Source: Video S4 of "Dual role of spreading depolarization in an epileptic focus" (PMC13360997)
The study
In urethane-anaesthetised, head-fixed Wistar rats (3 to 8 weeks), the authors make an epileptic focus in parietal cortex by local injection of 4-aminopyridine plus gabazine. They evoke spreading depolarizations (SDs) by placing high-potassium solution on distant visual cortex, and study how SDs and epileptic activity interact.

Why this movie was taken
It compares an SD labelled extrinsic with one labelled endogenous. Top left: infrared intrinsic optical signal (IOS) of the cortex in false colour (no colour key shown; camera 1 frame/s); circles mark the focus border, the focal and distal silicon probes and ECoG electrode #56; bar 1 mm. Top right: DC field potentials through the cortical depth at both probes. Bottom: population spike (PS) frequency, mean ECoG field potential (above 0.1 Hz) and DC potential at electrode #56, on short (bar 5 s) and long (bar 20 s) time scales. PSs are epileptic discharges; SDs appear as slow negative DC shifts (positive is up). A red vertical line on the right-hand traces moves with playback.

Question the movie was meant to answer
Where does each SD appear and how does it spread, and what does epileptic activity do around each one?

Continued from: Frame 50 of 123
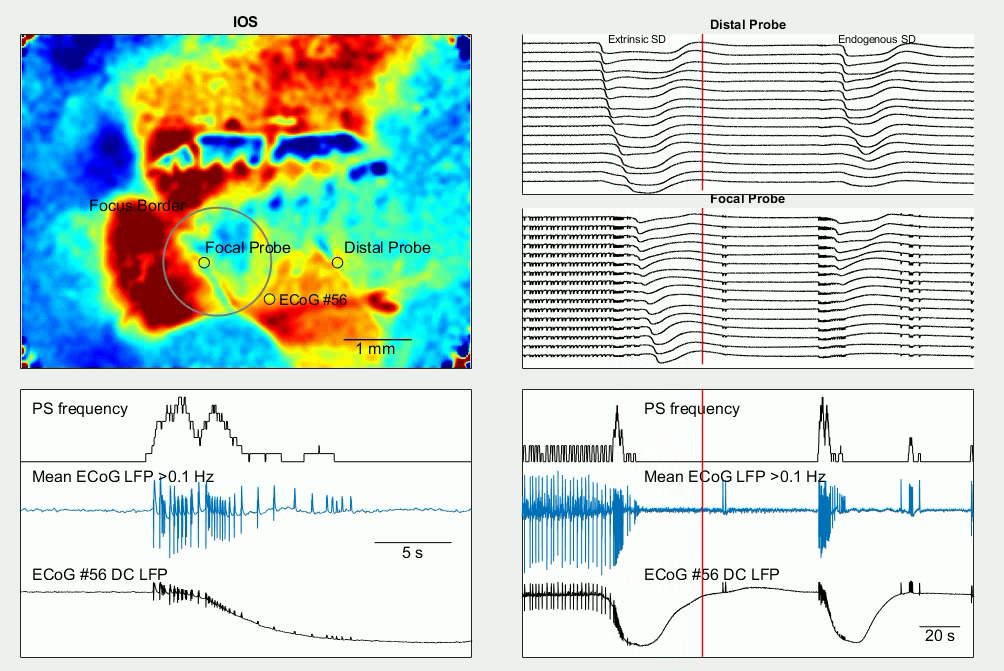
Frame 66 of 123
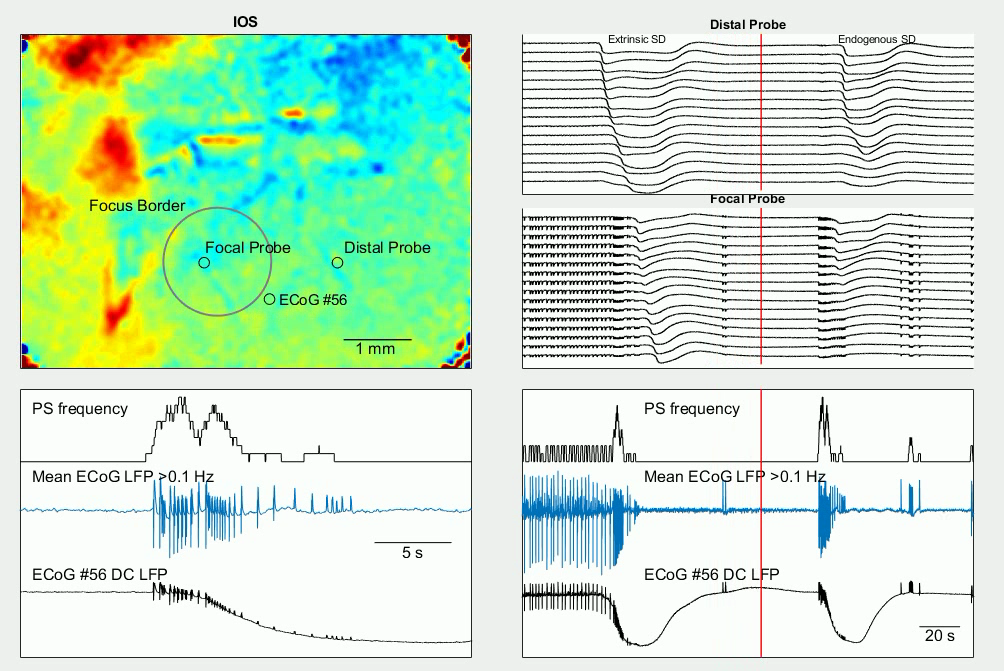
The focus has finished recovering from the extrinsic SD and makes its first brief attempt to fire, then falls silent again. About 10 s into this roughly 29 s interval, and some 40 s after the last discharge, a pair of discharges appears at the focal probe, in the mean ECoG and at electrode #56, while the distal probe stays flat. The network can therefore synchronise again, but not sustain its earlier rhythm. PS frequency stays at zero, and the ECoG deflections are mainly positive rather than strongly negative, so the superficial pyramidal cells may be recruited differently.

DC at #56 rises slightly above baseline and levels off, as continued electrogenic Na⁺/K⁺ pumping could produce. Such pumping, adenosine or depleted transmitter might keep the discharges sparse.

The reversed IOS phase leaves the focus, breaks up beyond the far border and fades, with DC flat at both probes. This fits a presumed vascular response running its course, with no new SD yet.

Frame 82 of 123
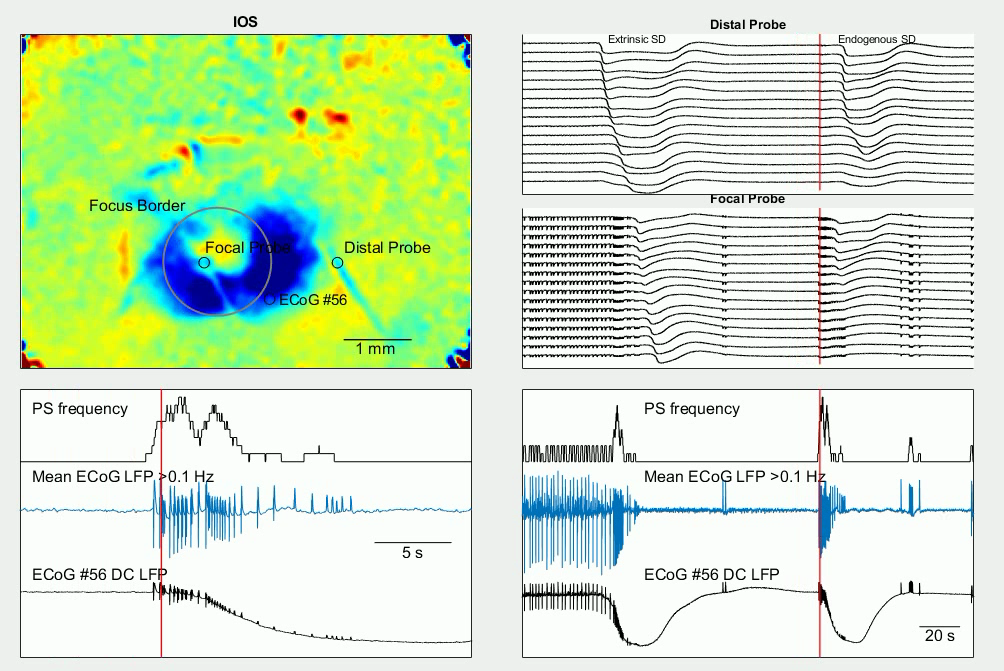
A new SD appears to have ignited at the focus and is spreading outward, the reverse of the extrinsic SD's route. An IOS change with the same sign as the extrinsic front emerges faintly as a broad arc, almost at once from below the focal probe to the border facing #56 and the distal probe. It then deepens into a broken ring, its edge moving toward the distal probe at about 4-5 mm/min. No front enters from the field margin, and the distal probe is still flat.

The focus had been electrically silent for about 45 s. The first optical change leads the discharge burst by roughly 6-8 s, and PS frequency is only now climbing. That lead does not prove that ignition came first: during the extrinsic SD the smoothed IOS also ran about 6-9 s ahead of the DC shift at both probes. Electrically, the burst starts while DC at #56 and the focal probe is still near baseline, unlike the extrinsic SD, where #56 sagged first. The burst could therefore help to ignite this SD, or answer potassium and glutamate from a site between the electrodes. Why the quiet focus ignited is unclear; 4-aminopyridine-boosted transmission could have raised local potassium.

The core is again passed over by the front phase of the optical signal, as during the extrinsic SD.

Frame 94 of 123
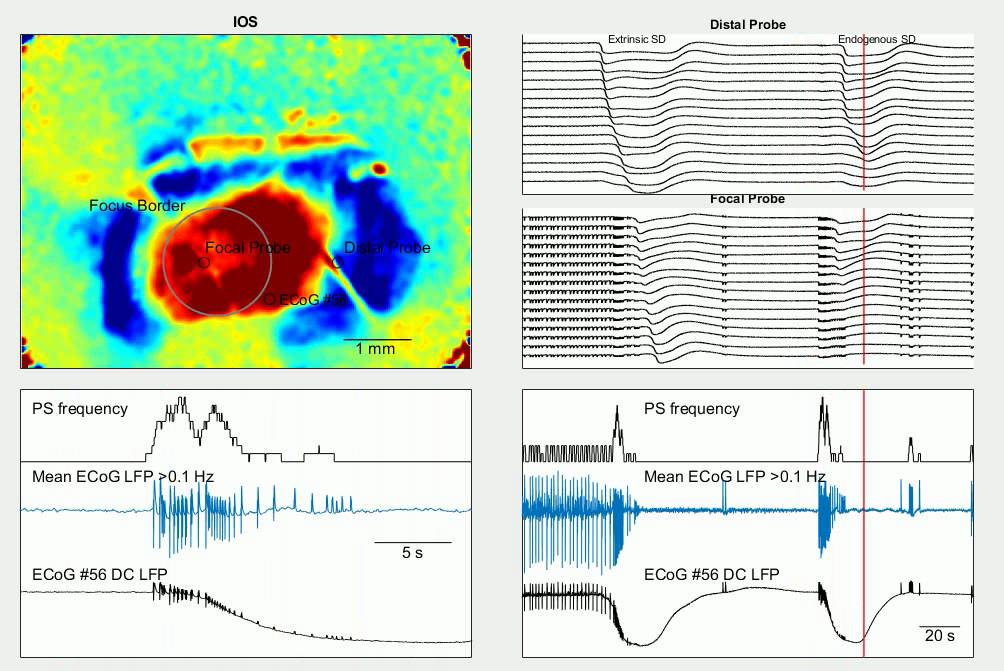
The endogenous SD has spread outward from the focus into surrounding cortex, while cells at the focus border have depolarised fully and are just starting to recover. Over about 21 s, the IOS front passes the distal probe before its DC shift runs from the upper to the lower traces, and reaches over 1 mm beyond. It leaves the focus at about 4 mm/min toward the distal probe, somewhat slower than the extrinsic SD, and more slowly still on the far side.

Discharges surge in two peaks. DC at electrode #56 falls steeply only about 3 s into the burst, well before the focal probe's main shift, so ignition probably lay nearer that border than the probe. At the focal probe the SD invades only about the upper half of the traces. The lower ones make no comparable shift and keep discharging for about 5 s after the upper ones start to fall, while the mean ECoG spikes turn purely positive. This fits a partial SD that silences superficial cells and spares deep generators, as described in rats for other SDs (PMC10676372). Depolarisation block can explain the superficial silence, but the deep cells' later stop probably needs another cause, such as lost drive.

The reversed IOS phase starts between the focal probe and #56 and expands outward behind the front, probably as a blood-volume response. Unlike after the extrinsic SD, it fills the central patch, so that tissue can respond and may react differently to each SD.

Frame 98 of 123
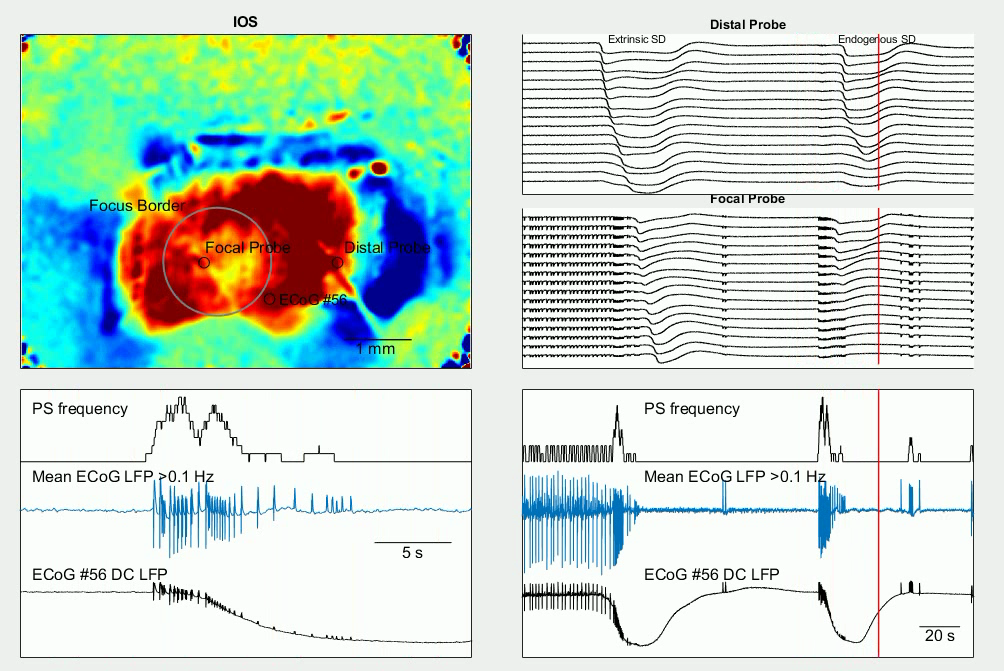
The cortex is repolarising in the wake of the endogenous SD, and recovery follows the SD outward from the focus. Over about 7 s, DC at electrode #56 climbs from barely off its trough to roughly 60-65% recovered, clearly faster than after the extrinsic SD. Ion pumping and glial clearance may have a smaller load here, though blood flow could also differ. At the distal probe, upper traces return to baseline while the deepest are only turning upward, so the surface again recovers first.

The reversed IOS phase expands past the distal probe and the opposite focus border at about 3 mm/min. Beyond the distal probe the front itself keeps travelling at roughly 4 mm/min toward the field margin, weaker than near the focus, whereas on the far side it gains little ground and fades. The SD is therefore still recruiting cortex on one side while the focus recovers. The reversal already fades in the core between the focal probe and #56, where it began. This supports an origin inside the focus and a vascular response following the wave.

No discharges occur, so the epileptic network stays silent; partial depolarisation could still contribute at this stage.

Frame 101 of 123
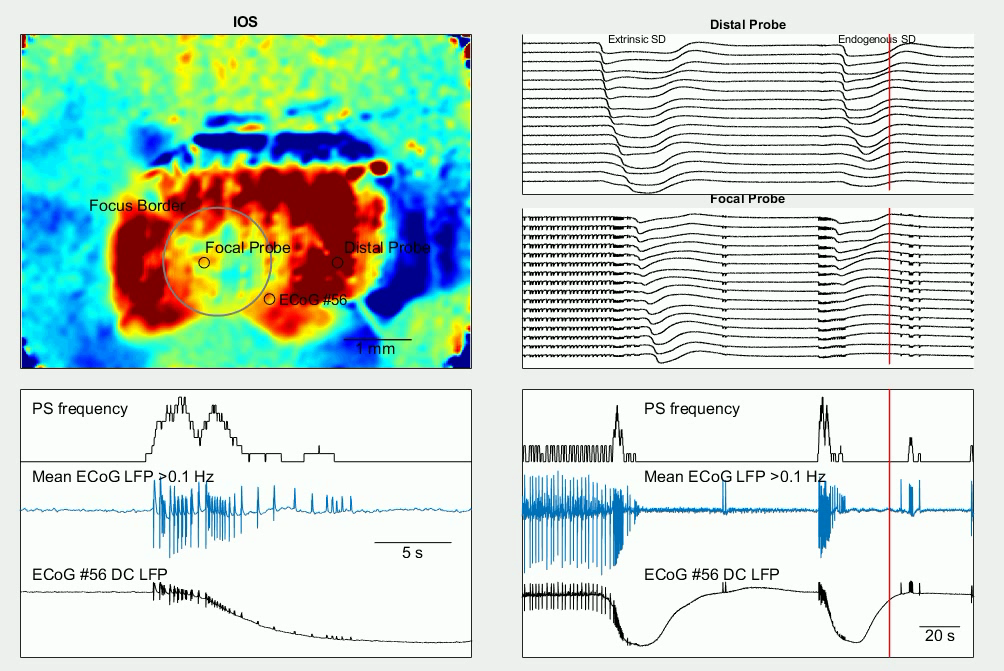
Neurons and glia at the focus border have rebuilt most of their ion gradients after the endogenous SD, and the optical aftermath has become a ring around the focus. Over about 5 s, DC at electrode #56 climbs from roughly 60-65% to about 85% recovered, and its slope begins to ease, much as it did late in the extrinsic SD. Upper traces at both probes are at or slightly above baseline, while the deep distal traces are still rising.

The reversed IOS phase drains from the focal core first, and its hollow widens to #56 and the near border. Its outer edge still creeps past the distal probe. After the extrinsic SD this phase cleared from one side of the focus to the other; here it clears from within, again placing the origin inside the focus. Blood volume or tissue scattering is probably normalising there.

PS frequency remains zero. With DC this close to baseline, depolarisation block is a weaker explanation for the silence; depressed transmission or adenosine may be maintaining it.

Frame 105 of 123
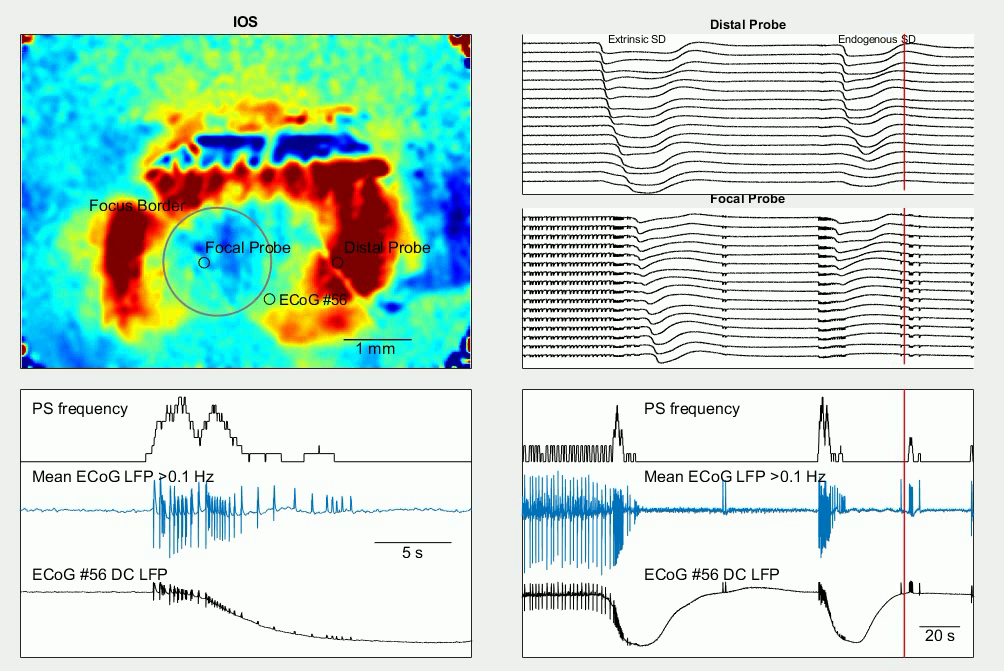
The epileptic network has begun to fire again after the endogenous SD, as the focus border comes almost back to its resting ion gradients. Over about 7 s, DC at electrode #56 flattens close to baseline. Around the middle of this interval, an isolated discharge appears at the focal probe, in the mean ECoG and at #56, while the distal probe shows none. It is negative in the deeper focal traces but not in the top ones, so deep cells probably generate it. PS frequency stays at zero, so firing is not yet sustained. The discharge comes roughly 28 s after the last one, against about 40 s after the extrinsic SD; the shorter depolarisation here may have left less transmitter depletion or metabolic depression.

The reversed IOS phase has now cleared the focal core and #56, and its inner edge reaches the distal probe while its outer edge still creeps outward. The core swings toward the original front's sign. Part of this is shared by distant cortex and may reflect the map's balance around its mean; with DC recovering at both probes, the excess is probably a vascular undershoot rather than another SD.

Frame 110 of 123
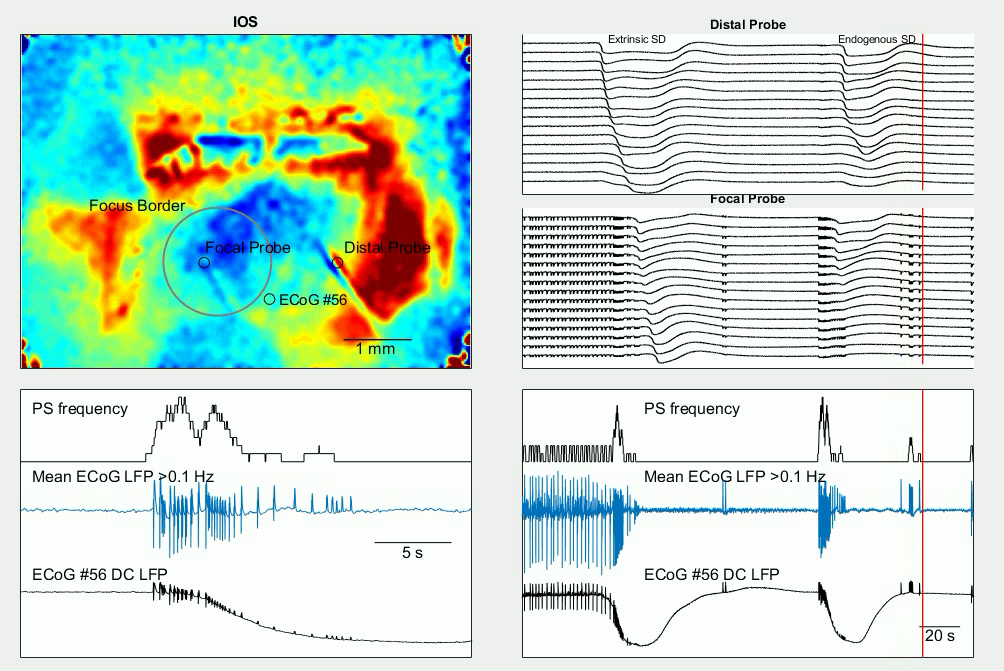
The disinhibited focal network briefly recovers enough to fire a cluster of discharges, but cannot yet restore its regular rhythm. During these roughly 9 s, a few closely spaced discharges appear at the focal probe, in the mean ECoG and at electrode #56, followed by one more. PS frequency leaves zero for the first time since the endogenous SD's burst, briefly exceeding the interictal level seen before the extrinsic SD, then returns to zero. DC at #56 stays flat near baseline, so this cluster does not accompany another SD there. The ECoG deflections are again mainly positive, as after the extrinsic SD. At the focal probe the cluster is negative through most of the depth but not in the top two traces, so deep cells are probably driving it while the most superficial ones still do not take part normally. The distal probe shows no discharges.

The reversed IOS phase weakens beyond the far border and retreats outward past the distal probe, while the core swings further toward the original front's sign. That swing began before the cluster, and DC is flat at the focal probe too, so a vascular undershoot remains likelier than a new ignition.

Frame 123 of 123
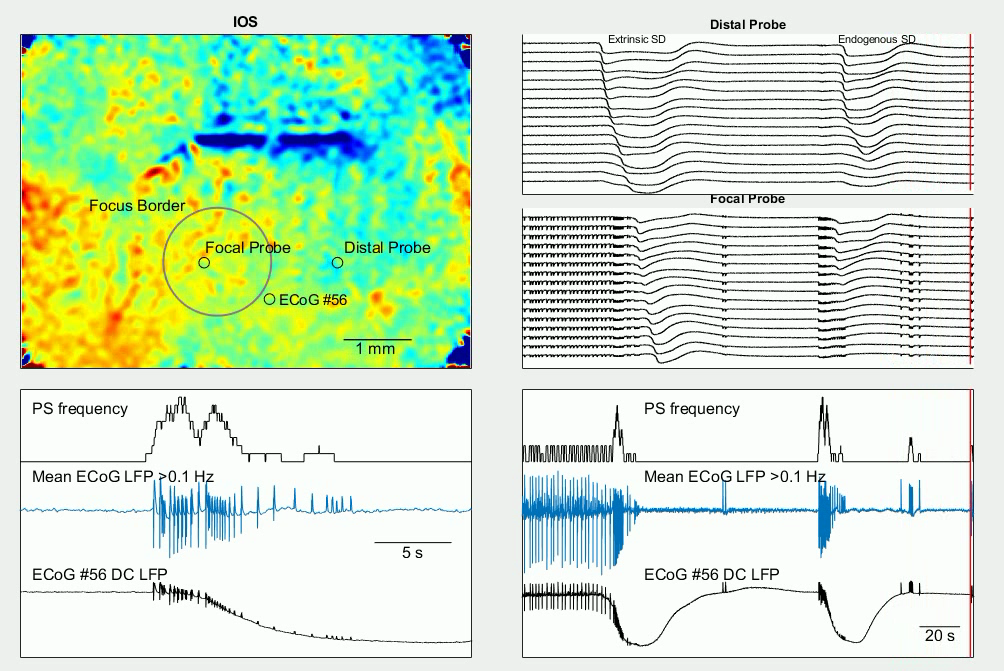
The cortex has returned to an optical and electrical near-rest after the endogenous SD, while the epileptic network stays mostly silent. For about 20 s, PS frequency remains at zero and DC is flat at electrode #56 and both probes. Discharges reappear only at the very end of the traces. Their ECoG deflections again have a large negative phase, and they are negative even in the top focal traces, as in the interictal state before either SD. Superficial pyramidal cells have therefore probably rejoined the discharge, although no rhythm is restored.

The core's swing toward the original front's sign dissolves without a DC shift, which supports aftermath rather than a new ignition. The reversed phase fades last at the outer margins, completing the outward sequence, probably as blood volume normalises. The straight elongated bands flip sign together and persist as tissue signal fades, as slight movement of a fixed structure would produce.

Overall, the extrinsic SD crossed the focus from outside, whereas the endogenous SD emerged at the focus on the side near #56. Discharges surged around both, then fell silent. The focus was quiet for about 45 s before the second, so ongoing interictal firing is not required up to ignition. Whether the burst itself or the depolarisation came first remains open.

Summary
4-Aminopyridine boosts transmitter release and gabazine removes GABA-A inhibition, so focal pyramidal cells fire together as population spikes. Times here are read from the 20 s bar. By about 30 s, an extrinsic SD advances from the distal-probe side. DC drops at the distal probe near 40 s. Discharging surges near 47 s as DC falls at #56, then stops by about 58 s, when the superficial focal core starts depolarising. Sodium-channel inactivation probably silences the border, while lost synaptic drive may quiet the core first. Ion pumping then probably restores DC, but only a discharge pair appears, near 100 s. A second SD emerges at the quiet focus, optically 6-8 s before a burst at about 147 s. It spreads outward, reaching the distal probe near 159 s, with #56 at its trough around 165 s. At the focal probe it invades only the upper layers, and deep discharges outlast the superficial shift by about 5 s. Afterwards discharges return only sporadically, from about 189 to 198 s and at the end (224 s).

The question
The extrinsic SD enters from the field margin, crosses the distal probe and invades the focus at about 6-7 mm/min (frames 17-33). The endogenous SD appears as an arc at the focus on the side near #56 and spreads outward at about 4-5 mm/min toward the distal probe, more slowly on the far side (frames 77-98). Around both, PS frequency surges while DC at #56 falls, then drops to zero and recovers poorly. Before the extrinsic SD, discharges were regular and #56 sagged before the surge; before the endogenous one, the focus was silent and the surge began before DC fell at #56 or the focal probe. The movie clearly shows both routes and the surge-then-silence pattern, but only partly explains ignition: it contains one example of each, and activity between recording sites could be missed.

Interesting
1. The focus ignites an SD after roughly 45 s without discharges. I am confident in the silence, but not in whether the burst or the ignition came first: the smoothed IOS leads the burst, yet it also led DC by 6-9 s at both probes during the extrinsic SD. Unfiltered IOS, potassium electrodes, glutamate imaging and denser DC recordings could settle the order.

2. Silence outlasts DC recovery. Returning ECoG discharges are mainly positive, and after the endogenous SD they are negative only below the top focal traces; the final ones regain a negative phase throughout. Deep generators probably recover before superficial cells, while transmission may be depressed, by adenosine for example. The pattern is clear; its cause is speculative. A1-receptor blockade and current-source density analysis would help.

3. Deep focal traces shift strongly in the extrinsic SD but not in the endogenous one, which fits a partial SD. Recurrent potassium-evoked SDs in rat cortex also often fail to reach deep layers (PMC5742611), so deep focal cells may still be refractory about 100 s after the first SD, or the endogenous SD may favour superficial layers there. I am confident in the difference, though not its generality. Varying the interval between SDs, and recording endogenous SDs without a preceding extrinsic one, would separate these.

